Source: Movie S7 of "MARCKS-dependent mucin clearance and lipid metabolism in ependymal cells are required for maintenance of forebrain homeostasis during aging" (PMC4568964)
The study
Ependymal cells line the ventricles of the brain and form a barrier between cerebrospinal fluid and brain tissue. The authors study MARCKS, a substrate of protein kinase C (PKC), in these cells in young, old and mutant mice.

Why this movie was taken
To follow MARCKS directly in living cells while PKC is activated. Newborn FOXJ1:Cre; tdTomato-reporter mice were electroporated in the brain ventricles with MARCKS fused to YFP; brains were harvested 24 h later, and the ependymal cells were imaged by time-lapse confocal microscopy after 28 days in culture. Red is tdTomato, marking ependymal cells; green is MARCKS::YFP. One panel, opening with a title card. The card gives t = 900 s (apparently the total length) and PMA, a drug that activates PKC, added at t = 600 s. The caption also mentions vehicle (DMSO) treatment; its timing is not stated, but it presumably precedes PMA. Frame interval and scale are not given.

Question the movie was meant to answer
Where is MARCKS::YFP in the cell, and does its distribution change after vehicle or PMA, and if so, how and how soon?

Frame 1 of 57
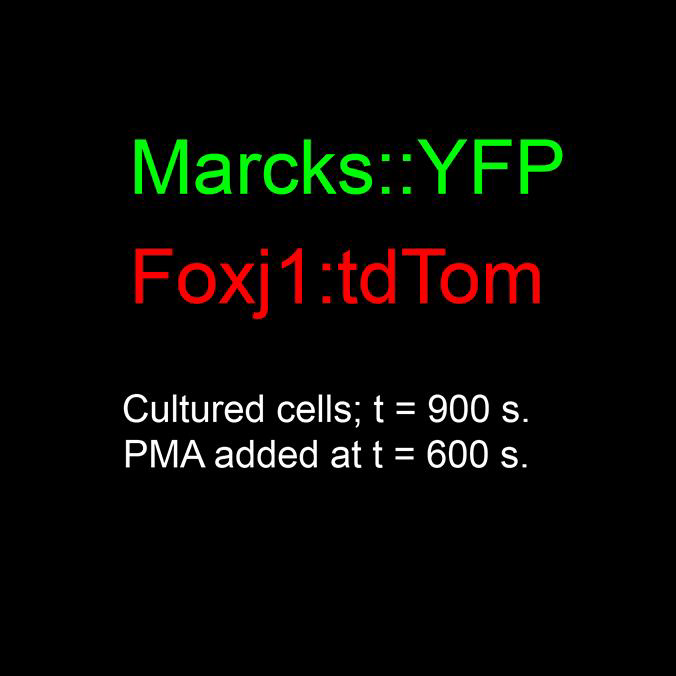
Ependymal cells are the multiciliated epithelium lining the brain ventricles, and MARCKS is one of the proteins that links their plasma membrane to signalling and the cytoskeleton. In other cell types, MARCKS holds to the inner leaflet by two weak contacts: an N-terminal myristate inserted in the lipid, and a basic effector domain attracted to acidic lipids such as PIP2. There it sequesters PIP2 and can bind actin. When PKC phosphorylates serines in the effector domain, the positive charge is neutralised, and myristate alone often cannot hold the protein, so it moves into the cytosol, typically within minutes. Calcium–calmodulin can release it as well.

PMA mimics diacylglycerol and activates conventional and novel PKCs directly, bypassing receptors. The experiment therefore asks whether MARCKS::YFP in these cells sits at the membrane at rest and leaves it when PKC is switched on, with vehicle testing for effects of solvent or handling. Foxj1-driven tdTomato identifies the ependymal lineage and should serve as a reference for cell shape and focus.

No cells are visible yet: this title card gives only the markers and PMA addition at 600 s of 900 s. The resting location of MARCKS therefore remains to be seen; membrane enrichment is my expectation, not an observation.

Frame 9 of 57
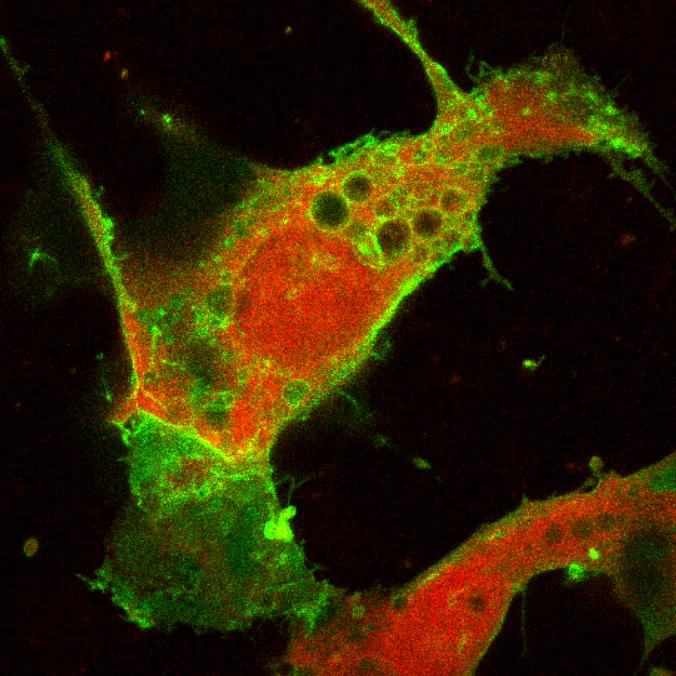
At rest, MARCKS is held mainly on membranes, as its myristate and basic domain would predict, so the expectation in the first note is supported. MARCKS::YFP lines the main cell's edge, fills its fine filopodia-like protrusions and marks its contact with the neighbour below. It is scarce in the large central oval, probably the nucleus, which tdTomato fills along with the cytosol.

MARCKS also rims round vacuoles that exclude tdTomato, and appears in small puncta. These may be endosomes or macropinosomes that kept plasma-membrane lipids, or lysosomes, where MARCKS has been found in other cells; overexpression could exaggerate this pool. The cells are spread out with long processes rather than packed as a ventricular sheet, so apical and basal sides cannot be judged. The neighbour carries little tdTomato, so its ependymal identity is less certain.

This is probably the pre-PMA baseline, although the frame has no clock. With only one image of the cells, no response to vehicle can be read yet.

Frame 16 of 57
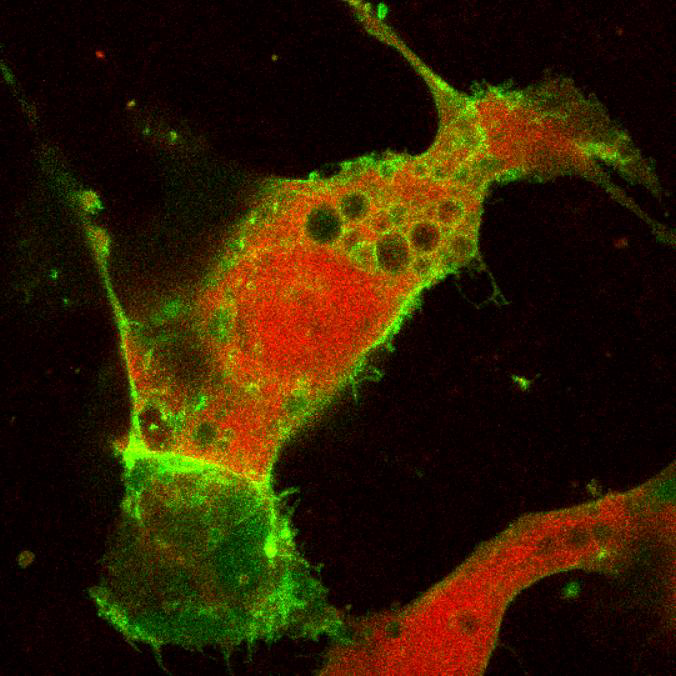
MARCKS stays on membranes over this interval while the membranes themselves are remodelled, so I see no sign of PKC-driven release. The main cell's edge, protrusions and vacuole rims remain labelled, and MARCKS::YFP does not build up in its nucleus or cytosol.

The clearest change is at the cell contact. A MARCKS-rich fold on the neighbour's side largely disappears within one step as the junction becomes a brighter, thicker band, strongest at its outer corner, and this then persists. Probably ruffled membrane has been drawn in against the junction, stacking more membrane there, rather than MARCKS being recruited from the cytosol. The stage does not move at that step, but the whole field, including a separate cell nearby, changes more than usual, so a small focus change or a longer gap in time may exaggerate it. Whether vehicle addition caused that step cannot be told.

Beside that corner, the main cell gains a vacuole with MARCKS-positive material inside, possibly a macropinosome. Fine protrusions also form along the free edges of both cells, and the long left process develops swellings, consistent with ongoing actin and membrane turnover.

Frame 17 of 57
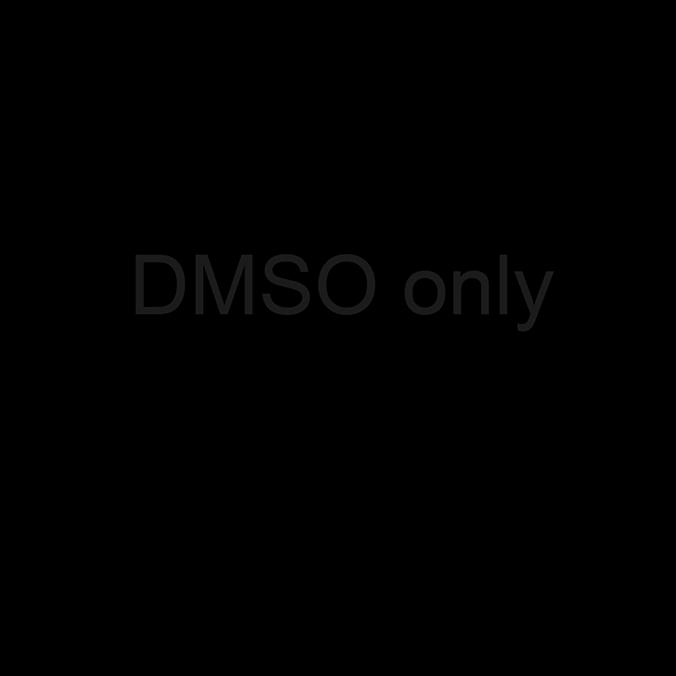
No cells are visible here. A "DMSO only" card fades in, most likely opening the vehicle segment, so nothing new can be said about MARCKS at this moment.

The card does help with the earlier frames. If it precedes the segment it names, everything so far was untreated baseline, and the thickening of MARCKS-rich membrane at the cell contact, left open in the last note, arose without DMSO or PMA. These cells therefore probably remodel their contacts and protrusions on their own, and a later change of that kind would not by itself indicate PKC activity.

The vehicle test matters because adding liquid can disturb cells through shear, osmotic change or a brief calcium rise, and calcium–calmodulin can also free MARCKS from membranes. DMSO itself should not activate PKC as PMA does. If MARCKS::YFP stays on the cell edges, contact and vacuole rims, a later shift into the cytosol could be attributed to PMA with more confidence.

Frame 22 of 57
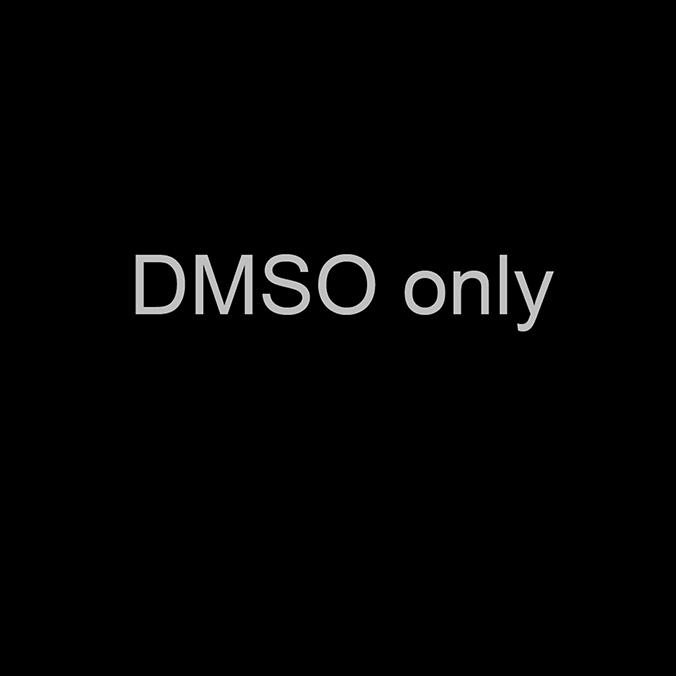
The cells stay out of view while the "DMSO only" card brightens, so this interval shows nothing about how MARCKS responds to vehicle. The last observed state still stands: MARCKS::YFP on the cell edges, protrusions, contact and vacuole rims, with little in the nucleus or cytosol.

The card does limit how timing can be read. It takes up movie frames without showing the cells, and an unknown amount of real time may have passed behind it while DMSO was added. Ependymal membranes were already remodelling before this break, so a different fold, vacuole or protrusion when the cells return would not by itself be a rapid response to solvent. The more telling sign of release would be loss of MARCKS from the membranes together with a matching rise in the cytosol, while tdTomato shows that the cell has kept its shape and focus.

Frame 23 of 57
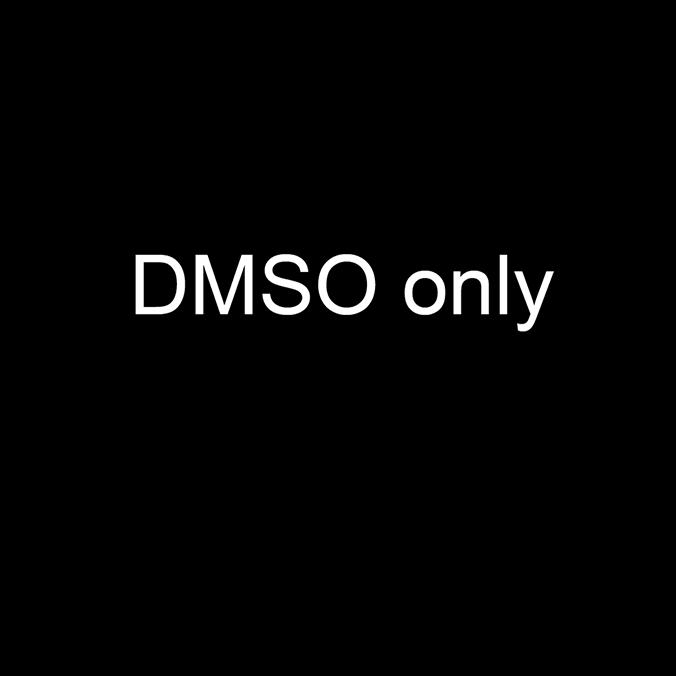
The cells are still hidden behind the "DMSO only" card, now at full brightness, so this interval adds no evidence about MARCKS or about the ependymal cells' response to solvent. The last state seen, with MARCKS::YFP on cell edges, protrusions, the contact and vacuole rims, remains the reference for what comes next.

The wording "only" does confirm that PKC has not been deliberately activated at this stage. MARCKS should therefore keep its basic effector domain unphosphorylated and stay bound to acidic lipids, apart from whatever basal PKC or calcium–calmodulin activity the cells have. That is a prediction for the vehicle segment, and it still assumes that the card introduces the frames that follow rather than labelling those already shown.

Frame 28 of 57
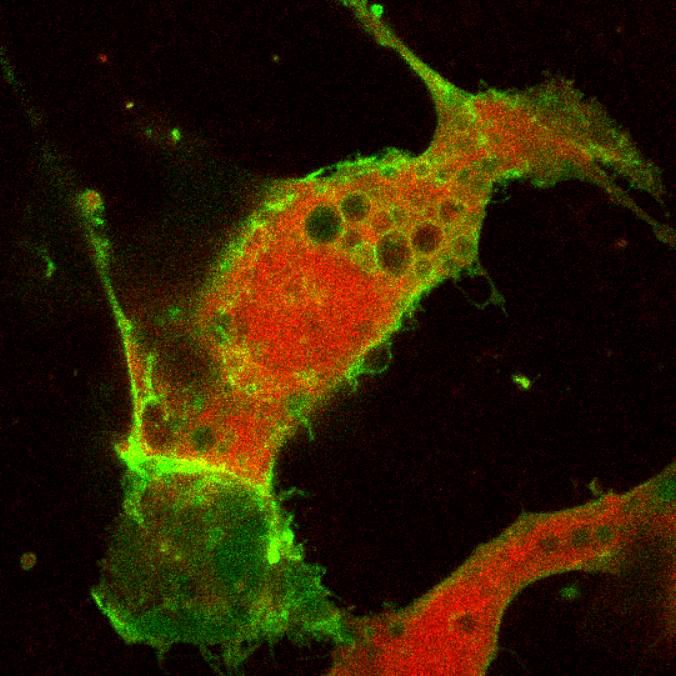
With vehicle most likely on the cells, MARCKS remains a membrane protein, so DMSO and the disturbance of adding it have caused no obvious release. MARCKS::YFP still outlines the main ependymal cell, its fine protrusions and many vacuole rims, and stays low in the tdTomato-filled nucleus. The contact with the neighbour remains the brightest band, strongest at its outer corner, as before the card. This argues against sustained PKC or calcium–calmodulin activity strong enough to free much of the protein. The cells differ across the card no more than they do between two neighbouring images, down to the fine shape of their edges, so probably little time is hidden there; only a release and rebinding faster than one imaging interval would have been missed.

The plasma membrane still looks active: thin MARCKS-positive loops project from the main cell's free edge and enclose tdTomato-poor space. They may be curled ruffles or open macropinocytic cups, a possible source of the vacuoles, but no closure is seen. Since protrusions were already remodelling untreated, I would not attribute them to DMSO. A single vehicle frame cannot exclude a slower response.

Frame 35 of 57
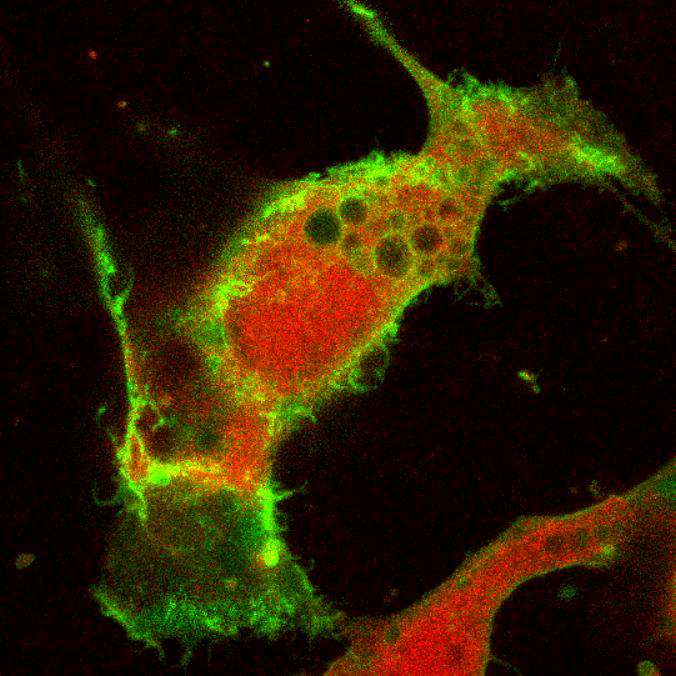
MARCKS stays bound to membranes throughout this vehicle interval, while the membranes keep moving. This strengthens the case that DMSO causes no sustained release: MARCKS::YFP remains on edges, protrusions, vacuole rims and the contact, and the nucleus stays almost free of it.

The main cell's free edge throws out MARCKS-lined loops that last only a few images: a pair that looks nearly closed collapses back into a frilly margin, and a larger loop then grows from the same stretch. All stay outside the cell body, so they look like curling ruffles, and uptake is not shown. Beside the contact's outer corner, another loop around a tdTomato-poor space widens and changes outline, while the larger vacuoles near the nucleus barely change and look like settled compartments. The neighbour extends and retracts fine spikes, probably actin-based.

In the last step, MARCKS brightens abruptly along the main cell's upper margin and beside the nucleus. The separate cell nearby also changes slightly more than usual at that step, so a small focus shift probably contributes; the nucleus and vacuoles keep their outlines, so ruffling of the upper surface is also possible. Recruitment of MARCKS from the cytosol need not be invoked.

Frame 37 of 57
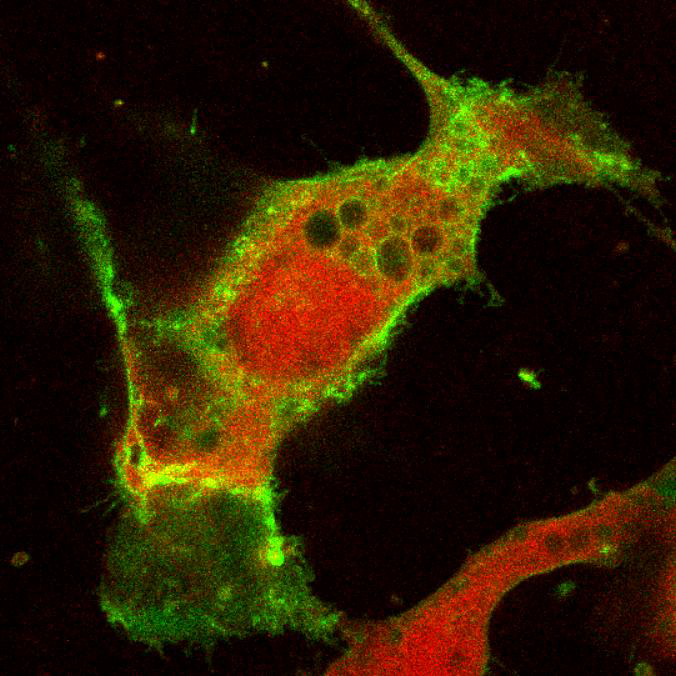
MARCKS still holds to membranes, and the vehicle-treated cells keep reshaping them. The loop on the main cell's free edge shrinks back and collapses into a frilly, MARCKS-rich margin, with no matching new vacuole visible inside. That favours a curled ruffle folding down over a completed macropinocytic cup, although uptake out of the focal plane cannot be excluded. The loop beside the contact's outer corner also breaks up, while the large vacuoles near the nucleus stay put.

The contact band first looks broad, then resolves partly into two strands, probably the apposed or folded membranes of the two cells. The neighbour's lower margin loses some ruffles and spikes, while a thin lamella bulges from its side.

MARCKS dims along the main cell's upper margin as small vacuole rims in its neck become clearer. Because the left process blurs at the same step, a focus change probably contributes. The nucleus stays nearly free of MARCKS, and no clear cytosolic rise suggests release.

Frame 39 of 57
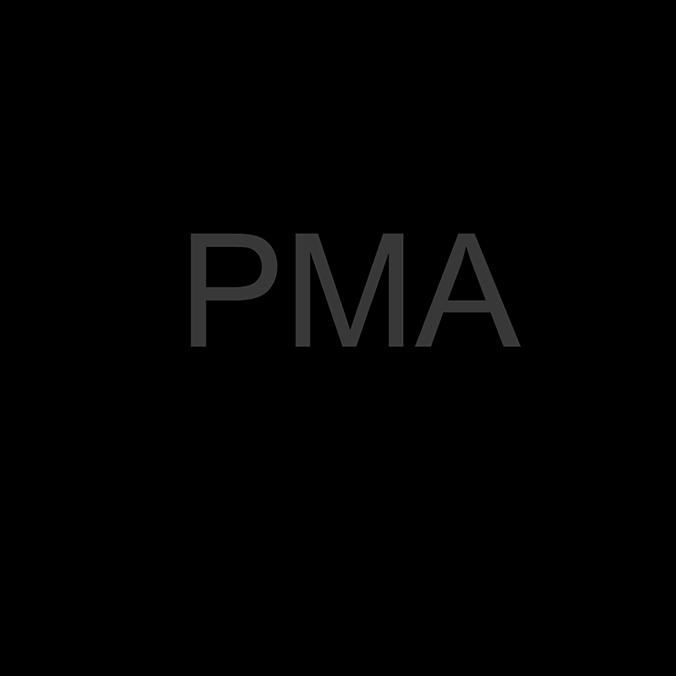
No cells are visible here: a "PMA" card fades in, so the MARCKS response to PKC activation has yet to be seen. The order untreated cells, "DMSO only" card, cells, "PMA" card supports the earlier assumption that each card introduces the segment after it. The last frames were therefore the end of the vehicle control, probably near 600 s, and MARCKS was still on the cell edges, contact and vacuole rims, with the nucleus nearly free of it.

PMA enters membranes directly and holds PKC in its active state, so any release should be sustained rather than a brief pulse. MARCKS on the plasma membrane may leave before the pool on vacuoles, because active PKC gathers mainly at the plasma membrane in many cells; that is a prediction. PMA also stimulates ruffling and macropinocytosis in other cells, so changed ruffles alone would not show MARCKS release. Its earliest phase could be hidden behind this card.

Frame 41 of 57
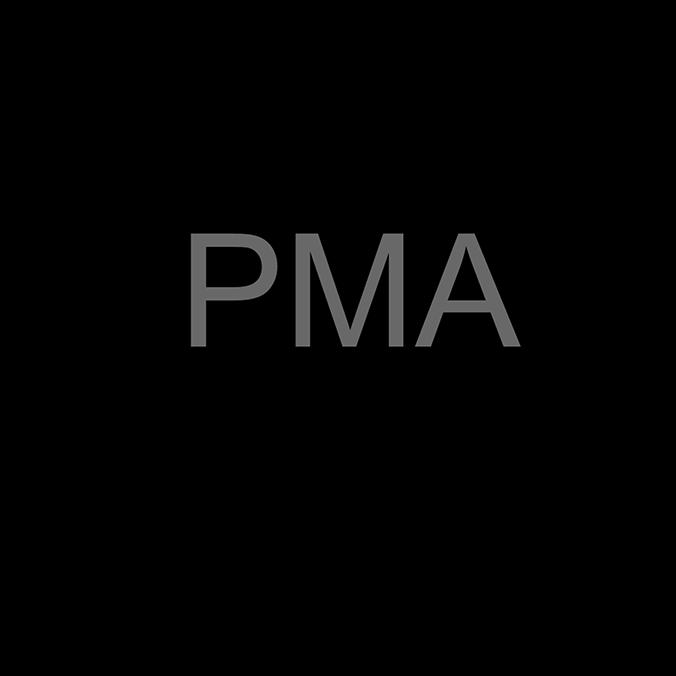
The ependymal cells remain hidden while the "PMA" card brightens, so the MARCKS response to PKC activation is still unseen, and the vehicle-treated state remains the reference.

One refinement to my earlier notes: I cited the nearly MARCKS-free nucleus as evidence against release, but the cytosol is the better place to look. MARCKS fused to YFP is roughly 60 kDa, large enough that it would probably cross nuclear pores slowly, and MARCKS is also an extended, acidic protein. If PKC frees it, the cytosol between the vacuoles should fill first, possibly leaving the nucleus as a dark oval. Release would then show as weaker edges, contact and vacuole rims against a brighter cytosol. Loss of MARCKS signal everywhere would instead suggest bleaching or a focus change, which tdTomato can help to check.

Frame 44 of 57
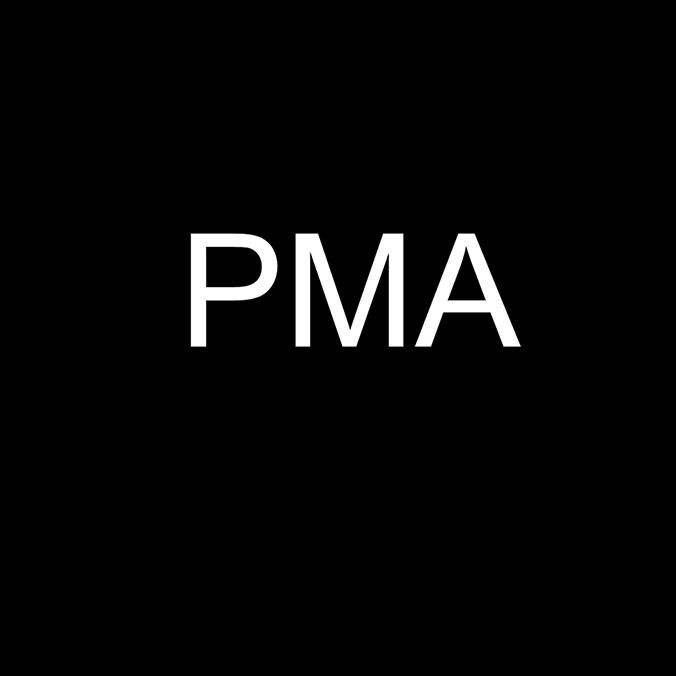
The ependymal cells are still hidden as the "PMA" card reaches full brightness, so this interval adds no evidence about MARCKS or PKC. The last vehicle frames, with MARCKS::YFP on edges, contact and vacuole rims, remain the reference.

The title card leaves at most about 300 s after PMA, which should be enough: in other cells, phorbol esters usually release MARCKS within minutes. The slow steps are probably PMA reaching the cells and PKC moving to the membrane and phosphorylating enough MARCKS. Once the effector domain is neutralised, a single myristate holds so weakly that the protein should detach within seconds. A gradual loss from membranes would therefore mostly report PKC activation building up. If MARCKS is already cytosolic when the cells return, the movie will give only an upper limit on the response time, because real time hidden by the card is unknown.

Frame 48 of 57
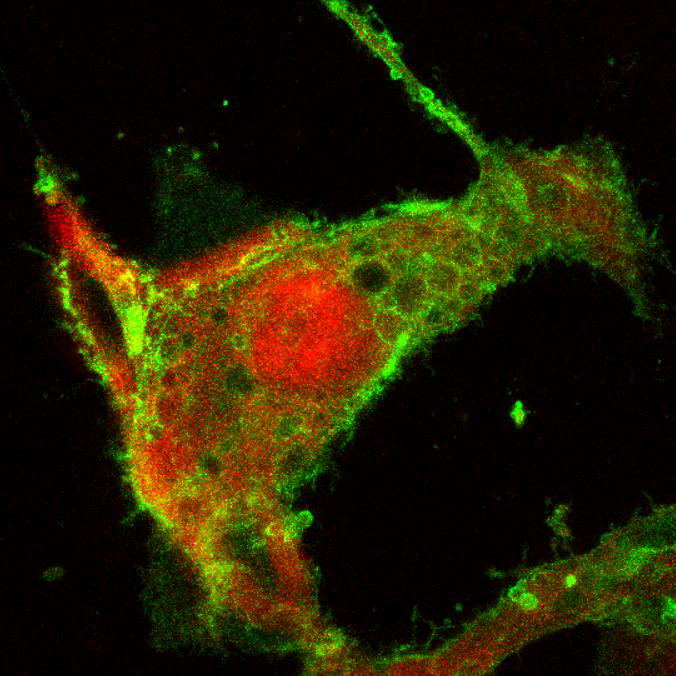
MARCKS is still held at the plasma membrane in the first image after the PMA card, so release has not visibly begun. MARCKS::YFP lines the main cell's free edges, spiky protrusions and thin process, and its excess at the free edge over the cytoplasm just inside, about 1.4-fold, matches that under vehicle. The cytoplasm between nucleus and cell margin is no brighter in MARCKS than before PMA, vacuole rims are as faint as at rest, and the nucleus remains nearly free of it. Either PKC has not yet phosphorylated enough MARCKS, or this image was taken very soon after PMA arrived.

The same main cell can be recognised by its nucleus, vacuole cluster and upper process, but it has changed much more across this card than across the vehicle card. The bright contact band is gone, the MARCKS-rich, tdTomato-poor neighbour is reduced to a faint sheet, and the nucleus looks rounder. The cell nearby, which carried little MARCKS, now shows MARCKS on its edge and spikes. Real time was probably skipped, with some change of focus, so these differences cannot be credited to PKC. Since MARCKS still marks the edges, the decisive test, whether they fade as the cytosol fills, can still be followed from here.

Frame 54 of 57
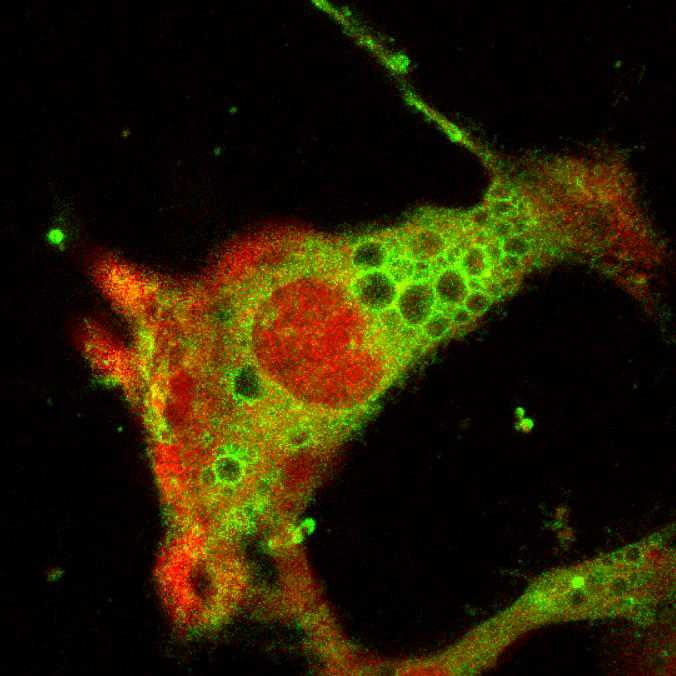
PKC activation now appears to strip MARCKS from the plasma membrane, and most of the switch happens in a single step. Only three new images fall in this interval, each shown twice. In the first, the main cell's free edge loses its MARCKS peak and the cytoplasm beside the nucleus nearly doubles its MARCKS::YFP; tdTomato rises there too, but less, so thickness or focus explains only part. The bright patch at the left branch point fades one image later. Thin MARCKS-labelled sheets beside the cell fade over the same images. The nearby tdTomato-rich cell goes the same way, its interior becoming brighter than its edge. The nucleus still excludes MARCKS, so the freed protein stays cytoplasmic.

Vacuole rims sharpen and keep brightening after the cytosol has filled, reaching nearly twice their brightness before release, so my expectation that they would fade was wrong. They probably capture freed MARCKS, although a focus change, suggested by the sharper nucleus, may exaggerate this. In HeLa cells, phorbol ester likewise gathers phosphorylated MARCKS near the nucleus, with large PKC-positive vesicles (PMC3978357).

The cell also retracts: its fine spikes largely vanish, the left arms shorten, leaving a MARCKS-rich remnant, and the upper process thins around its beads. PKC probably also weakens cortical actin and adhesion here.

